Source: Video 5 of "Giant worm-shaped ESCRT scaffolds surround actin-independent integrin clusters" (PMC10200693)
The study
The authors study ESCRT proteins, which remodel membranes, in human dendritic cells grown from blood monocytes (moDCs) and in other cell types. They ask where these proteins are found at the plasma membrane and how this relates to adhesion, membrane repair and extracellular vesicles.

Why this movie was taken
It follows the ESCRT-III protein IST1 in a live cell from the moment of seeding on a glass-bottom dish. The moDC was transfected by electroporation with IST1-GFP (shown in orange) and filmed at room temperature by TIRF microscopy, which mainly excites fluorescence close to the glass. Laser power was very low to limit phototoxicity. The methods give serum-free medium for TIRF imaging. The grey image beneath the orange looks like transmitted light, but the paper does not say so. Single panel; one frame every 3 s; printed clock 0 to 1656 s (about 27 min). Scale bar 10 µm.

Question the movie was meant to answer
How does the IST1-GFP signal near the glass behave over time after the cell is seeded?

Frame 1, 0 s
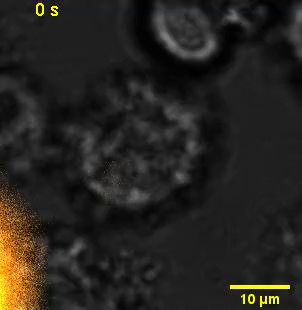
The central cell is a human dendritic cell grown from a monocyte, at the start of the recording after seeding, and it has built little or no detectable IST1 structure at its glass-facing membrane. Dendritic cells settle, attach through integrins and actin-rich contacts, then spread. IST1 belongs to ESCRT-III, whose subunits are soluble in the cytosol and assemble into filaments on membranes, where they bend, constrict or cut them, before the ATPase VPS4 disassembles them. In other cells this machinery works in endosomal sorting, membrane repair and vesicle budding. Because TIRF mainly excites GFP close to the glass, IST1-GFP should brighten as the lower membrane comes down, and should form spots or patches if IST1 assembles there. The movie tests whether that happens, where, and for how long.

For now the cell is compact, about 20 µm across, with a lumpy, probably ruffled surface and no obvious broad, thin lamella. Only a faint, grainy IST1-GFP haze lies under one side, perhaps where the membrane first nears the glass, though weak expression would look similar. A neighbouring cell is far brighter but diffuse, with no resolved puncta, probably from high expression or closer contact; its signal alone does not show assembly.

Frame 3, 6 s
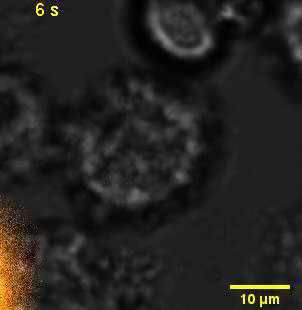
The central dendritic cell is already resting stably enough to hold its place, but it shows no spreading and no IST1 assembly at its glass-facing membrane. Its outline and surface relief are essentially unchanged, while the rounded cell beside it shifts by about 1 µm and another cell moves in from the side. Those neighbours are probably still loosely settled and carried by fluid or rolling, whereas the central cell may have formed its first weak contacts. Its IST1-GFP haze becomes slightly sparser, a change too small and noisy to call loss of IST1; slight membrane movement or bleaching could do the same.

The bright neighbour's diffuse IST1-GFP edge recedes by a few micrometres in 6 s. That is more likely a poorly attached, strongly expressing cell drifting or lifting than ESCRT-III disassembly, because the whole signal retreats without any puncta resolving. This makes firm, close contact a less likely explanation for its brightness than I allowed earlier.

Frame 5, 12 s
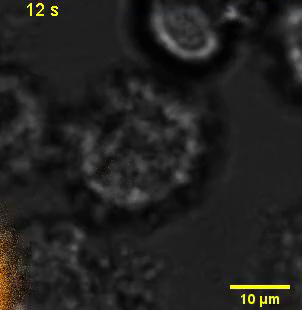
The central dendritic cell stays in the lag before spreading. Its ruffled outline holds its place, no lamella extends, and the IST1-GFP grains beneath it only flicker from one exposure to the next, so neither ESCRT-III assembly nor loss can be claimed. Twelve seconds at room temperature is probably too short to organise integrin contacts and actin for spreading.

The strongly expressing neighbour keeps leaving. Its whole diffuse glow withdraws by roughly another 2.5 µm, at about 0.4 µm/s, and weakens as it goes, while the membrane relief of the cell next to it stays nearly in place. This speed is high for a crawling dendritic cell. The rounded cell, meanwhile, slides back almost to where it began without changing shape, so it is rocking rather than travelling, as expected for a cell not yet firmly attached. The blurred edge of the bright neighbour suggests that much of its GFP is cytosolic and lies above the focal plane, excited by stray light, so its brightness probably reports little about IST1 at the glass.

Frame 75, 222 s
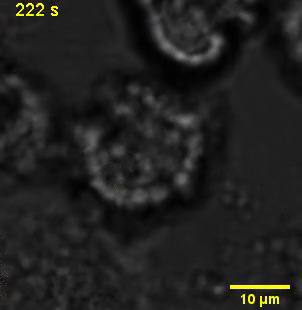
The central dendritic cell is still in its lag before spreading after more than three minutes, and IST1 has not yet assembled visibly at its lower membrane. The cell keeps its place and its diameter of about 20 µm, so it is probably held by weak contacts, while its surface slowly reorganises. From about 117 s, its margin resolves into a row of rounded lobes 1–2 µm across, perhaps ruffles or small blebs shaped by cortical actin, though a focus shift could sharpen them too. Only a few flickering IST1-GFP grains remain on one side, with no lasting puncta. Much of the lower membrane may still lie beyond the evanescent field, so this does not show that IST1 is absent.

The bright neighbour's signal has essentially gone by 21 s, which fits departure. The cell beside it loses its relief by 81 s, through flattening or leaving focus. The rounded cell keeps shifting by about a micrometre early on, then widens and curls its edge, so its movement is not purely passive, as I had suggested.

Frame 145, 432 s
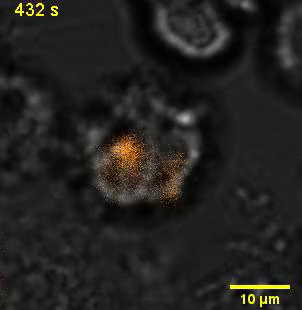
The central dendritic cell has now brought parts of its lower side close to the glass, and IST1-GFP accumulates there in separate patches. The first, about 4 µm across, appears between 222 and 258 s near the earlier faint grains. A second becomes distinct at the cell margin between about 312 and 330 s, where only a trace had flickered before, and the first patch steps up at nearly the same time. Both brighten again between about 363 and 390 s. The marginal site then levels off while its signal stretches several micrometres along that side by 432 s.

This fits an uneven cell body touching down at one place after another, probably stabilised by integrins and actin. The shared steps suggest that the cell body also settles as a whole, or that the focus shifts slightly, rather than each site acting alone. The patches last for minutes but remain diffuse, so cytosolic IST1-GFP entering the evanescent field could explain them as well as ESCRT-III assembly; no reference marker separates the two.

The cell's outline has not widened and part of its lobed margin has smoothed, so close contact is forming before any visible spreading. Half the cell still shows almost no signal.

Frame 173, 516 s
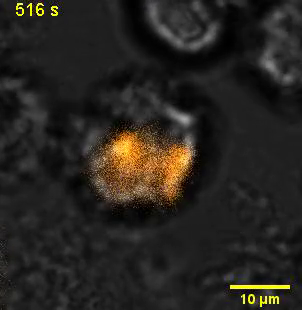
The dendritic cell is joining its separate contact sites into one broad zone, and IST1-GFP now covers most of its lower side except the part facing the rounded neighbour. The marginal patch leads. Between 459 and 474 s it brightens at one end while the first patch stays flat or even dims slightly, so a general change in focus or illumination cannot explain this step. By 516 s it forms a strip about 8 µm long along the edge. The first patch brightens mainly after 489 s, as a weaker haze fills the space between them.

Probably each early contact pulls adjacent membrane down, helped by integrin engagement and cortical actin. The later rise across the whole zone fits the cell body settling closer to the glass. The two sites remain brightest, from tighter contact or from IST1 recruitment, but resolve no puncta that would favour assembly. The cell's outline has not widened, so contact is still growing beneath the existing cell body, without a visible advancing lamella.

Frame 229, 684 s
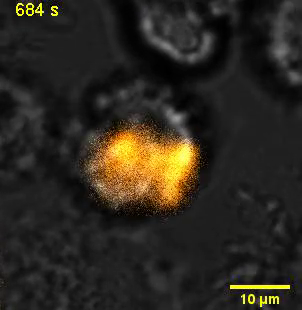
The dendritic cell is strengthening its contact with the glass rather than just extending it, and the marginal site now dominates. Between about 519 and 555 s the end of this strip nearer the rounded neighbour brightens strongly while the first patch stays flat. From 573 to 600 s the gain moves to the other end of the strip and to the bridge, but the strip's lower-signal end falls back by about 640 s, so this contact is not yet secure. From about 645 to 684 s the strip, the bridge and the first patch all gain signal. A local step, a partial loss and then a wider rise fit one well-anchored edge tightening first and the cell body then settling, probably through integrins and cortical actin.

The fluorescent zone creeps outward by about 0.5 µm at the marginal side, possibly the first slight spreading; at the far side a similar shift is explained by brightening of a faint rim. The side facing the neighbour stays dark, with small lobes still visible, so its membrane is probably still raised.

The growing difference between sites could reflect local IST1 recruitment, but the signal remains diffuse, so closer contact or thicker cytoplasm within the evanescent field explains it equally well.

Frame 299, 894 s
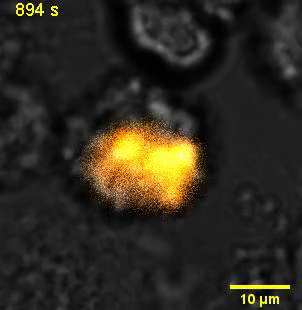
The dendritic cell is now consolidating its contact mainly inward, under its own body. The first patch strengthens by about 753 s, then mostly holds. The bridge next to the marginal strip fills in between about 726 and 825 s, turning the narrow strip into a broad IST1-GFP zone several micrometres wide. The outer edge advances only slowly, by about 0.5 µm at the far and marginal sides in three and a half minutes, as the faint far rim also gains signal. That is far short of a lamella, and fits the underside of the cell peeling gradually down onto the glass.

The sites stay distinct, separated by a dimmer gap, and hold their positions for minutes, as expected for membrane pinned by integrins and cortical actin. Toward the rounded neighbour, the margin reshapes from a smooth edge into rounded lobes with almost no IST1-GFP, probably ruffles or blebs still raised off the glass.

Local IST1 recruitment remains possible, but the signal is still diffuse, and noise from the weak illumination could hide small puncta, so tighter contact alone would suffice.

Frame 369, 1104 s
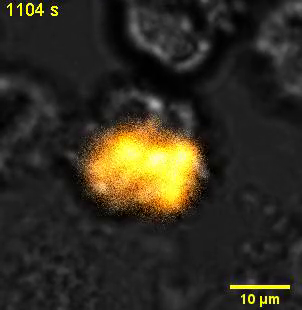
The dendritic cell is bringing its weaker far side closer to the glass while one compact site strengthens within the established contact. IST1-GFP on the far side rises by roughly 40–50%, the largest relative gain of this interval, and the zone extends by nearly 1 µm at the end of the marginal strip away from the rounded neighbour. Until about 1032 s the bridge, the near end of the strip and the first patch all soften together by a few percent, no more than the frame-to-frame flicker, so a slight change in focus or contact is enough to explain it.

From 1035 to 1104 s the bridge then brightens as a distinct core about 2 µm across, while the near end of the strip beside it stays flat. A change in focus or illumination would not choose one site, so the membrane has either come closer there or gained IST1. Toward the neighbour, lobes reorganise into a curved rim around a darker space, probably a raised ruffle, with only faint IST1-GFP reaching its base.

The new core favours local recruitment somewhat more than uniform settling would. Its size does not argue against assembly: in another dendritic cell from the same study, IST1-GFP forms sharply bounded, immobile patches of about 1–3 µm. The core here has softer edges and lower contrast, so it remains unproven.

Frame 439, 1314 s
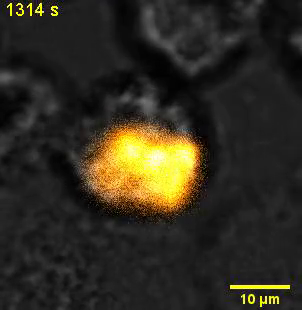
The dendritic cell keeps its contact area almost unchanged while the bridge becomes the brightest site beneath it. This IST1-GFP core stays at the position it took up earlier, keeps a width of about 2.3 µm, and peaks near 1260 s. The surrounding zone fills in as well, so core, strip and first patch now read as one broad zone, but the core remains distinct within it. All sites flare together by about 5% around 1134–1150 s and fall back, which points to a shared cause such as focus, illumination or brief settling of the cell body, not to IST1 turnover at one place.

On the opposite side only the outermost rim thins, by roughly a fifth of its signal, drawing its edge in by about 0.3 µm; the membrane just inside it gains. The cell therefore trims its far edge rather than tilting over toward the strip.

Toward the rounded neighbour, the raised rim holds its curve until about 1245 s, then breaks into irregular folds, probably as actin support reorganises. This starts before the neighbour begins to lose its relief at 1314 s, so defocus alone is unlikely to explain it. IST1-GFP does not spread into the folds, so that membrane probably remains off the glass.

A compact core that grows and stays in place keeps local IST1 recruitment plausible, though a tighter point of adhesion would look the same.

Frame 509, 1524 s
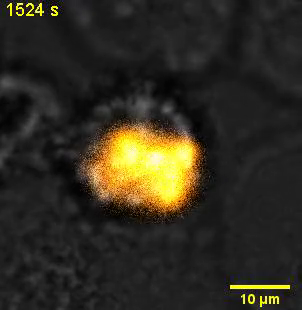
The dendritic cell reaches its strongest IST1-GFP signal and then begins to lose it slowly, without moving its contact sites. The first patch, the bridge and the marginal strip all brighten by several percent to a maximum at about 1353–1440 s, and the weaker side follows. By 1524 s most sites have dimmed again by about 5%. A rise and fall shared by every site fits the cell body settling and easing, a small focus shift, or gradual bleaching, better than local IST1 assembly and disassembly.

Three compact bright cores stand out at the maximum: the first patch, the bridge and the near end of the strip. The first two are each a little over 2 µm wide and move by less than about 0.5 µm, so they are probably pinned by adhesions and cortical actin. Persistence alone does not show stable ESCRT-III filaments, because cytosolic IST1-GFP could exchange continuously within close-contact regions.

The neighbours behave differently. The rounded one flattens and broadens between 1314 and 1524 s, while the lobes of the central cell stay sharp, so loss of focus is an unlikely reason. Another thin, smooth cell margin advances to within a few micrometres of the marginal strip. Conditions on this glass therefore seem to allow spreading, yet the central cell does not spread; its side toward the rounded neighbour still carries an arc of raised lobes about 1 µm across, almost free of IST1-GFP.

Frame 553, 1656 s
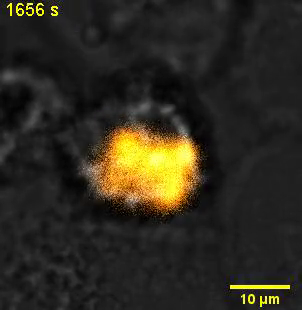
The dendritic cell ends the recording with its contact pattern intact but slowly weakening. IST1-GFP continues the decline that followed its maximum, losing a further 3–10% of its displayed brightness at nearly every site since 1524 s, while the first patch, the bridge and the strip keep their places. The final exposure looks dimmer than those just before it, but the signal flickers this much from frame to frame, so it does not mark a sudden detachment. A gradual loss shared by most sites fits bleaching even at low laser power; slight lifting of the cell body or focus drift could contribute, and nothing singles out IST1 leaving the membrane. The fluorescent zone draws in by only about 0.5 µm on the side away from the marginal strip, perhaps a small retraction of that edge.

Toward the rounded neighbour, the lobes beside the strip draw into a narrower, more continuous raised rim, still without IST1-GFP.

Over 27 minutes, IST1-GFP at the glass rose at separate sites, which joined and persisted for many minutes without the cell forming a lamella. This shows lasting local enrichment near the glass. The fixed cores, about 2 µm wide, would be compatible with IST1 structures, but without a reference marker the movie cannot separate ESCRT-III assembly from close contact.

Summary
A dendritic cell that has just settled must bring its lower membrane close to the glass, probably through integrins and cortical actin. IST1, a soluble ESCRT-III subunit, can then appear in the TIRF field either by assembling on that membrane or simply because IST1-containing cytoplasm has come closer. For almost four minutes the cell held its place with only faint IST1-GFP grains. A first patch arose between 222 and 258 s and a second at the margin at about 312–330 s. The two joined by 516 s, and the marginal strip then dominated. The bridge between them filled in by about 825 s and from 1035 s grew into a compact core that became the brightest site. The footprint crept outward by about 1 µm between 600 and 1104 s. Signal peaked at about 1353–1440 s, then declined slowly and almost evenly by about a tenth of its displayed brightness, while the main sites kept their places. The cell never formed a lamella, although neighbours flattened and spread late in the recording, and its side facing the rounded neighbour stayed almost free of IST1-GFP while its raised folds remodelled. The cell therefore built and tightened contact beneath its existing body, probably pinned at a few anchored sites.

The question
Partly answered. The time course is clear for this one cell: IST1-GFP near the glass is almost absent at 0 and 222 s, rises at separate sites by 432 s, joins into one zone by 516 s, keeps rising to a maximum at about 1353–1440 s, and is still strong at 1656 s after a slow decline that bleaching could explain. The enrichment is delayed, patchy and lasting, unlike the tens of seconds that ESCRT-III stays at a single HIV-1 budding site (PMC6080951). Its cause is not resolved. Much of the signal is diffuse, and no membrane or cytosolic marker separates IST1 recruitment from closer contact. The size of the cores, about 2 µm, does not rule out assembly, because another dendritic cell in the same study shows sharply bounded, immobile IST1-GFP patches of about 1–3 µm; the cores here are softer and lower in contrast.

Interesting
1. The main IST1-GFP sites stay in place for many minutes. They may mark adhesions that hold the membrane down or recruit IST1. I am confident of the persistence, but not of its cause. Co-imaging paxillin or vinculin, a membrane dye and untagged fluorescent protein would separate these, and FRAP would show whether IST1 exchanges.

2. From 1035 to 1104 s the bridge brightened by about 15% as a compact core while the near end of the strip beside it stayed flat. This local gain cannot be a shared focus or illumination change, unlike the flickers and the late decline that affect most sites together. It could be IST1 recruitment or membrane drawn closer at one point. My confidence is moderate. Interference reflection microscopy would track the membrane gap, and a cytosolic reference in the same cell would show whether IST1 rises beyond it.

3. Neighbouring cells flattened and spread after about 1314 s, while this cell kept raised folds on one side and gained almost no IST1-GFP there. The cell may be polarised early, with one side adhering and the other ruffling; crowding, transfection stress or chance uneven landing are also plausible. My confidence is low from one cell. Many isolated and paired cells with an actin reporter, imaged in three dimensions, would test this.

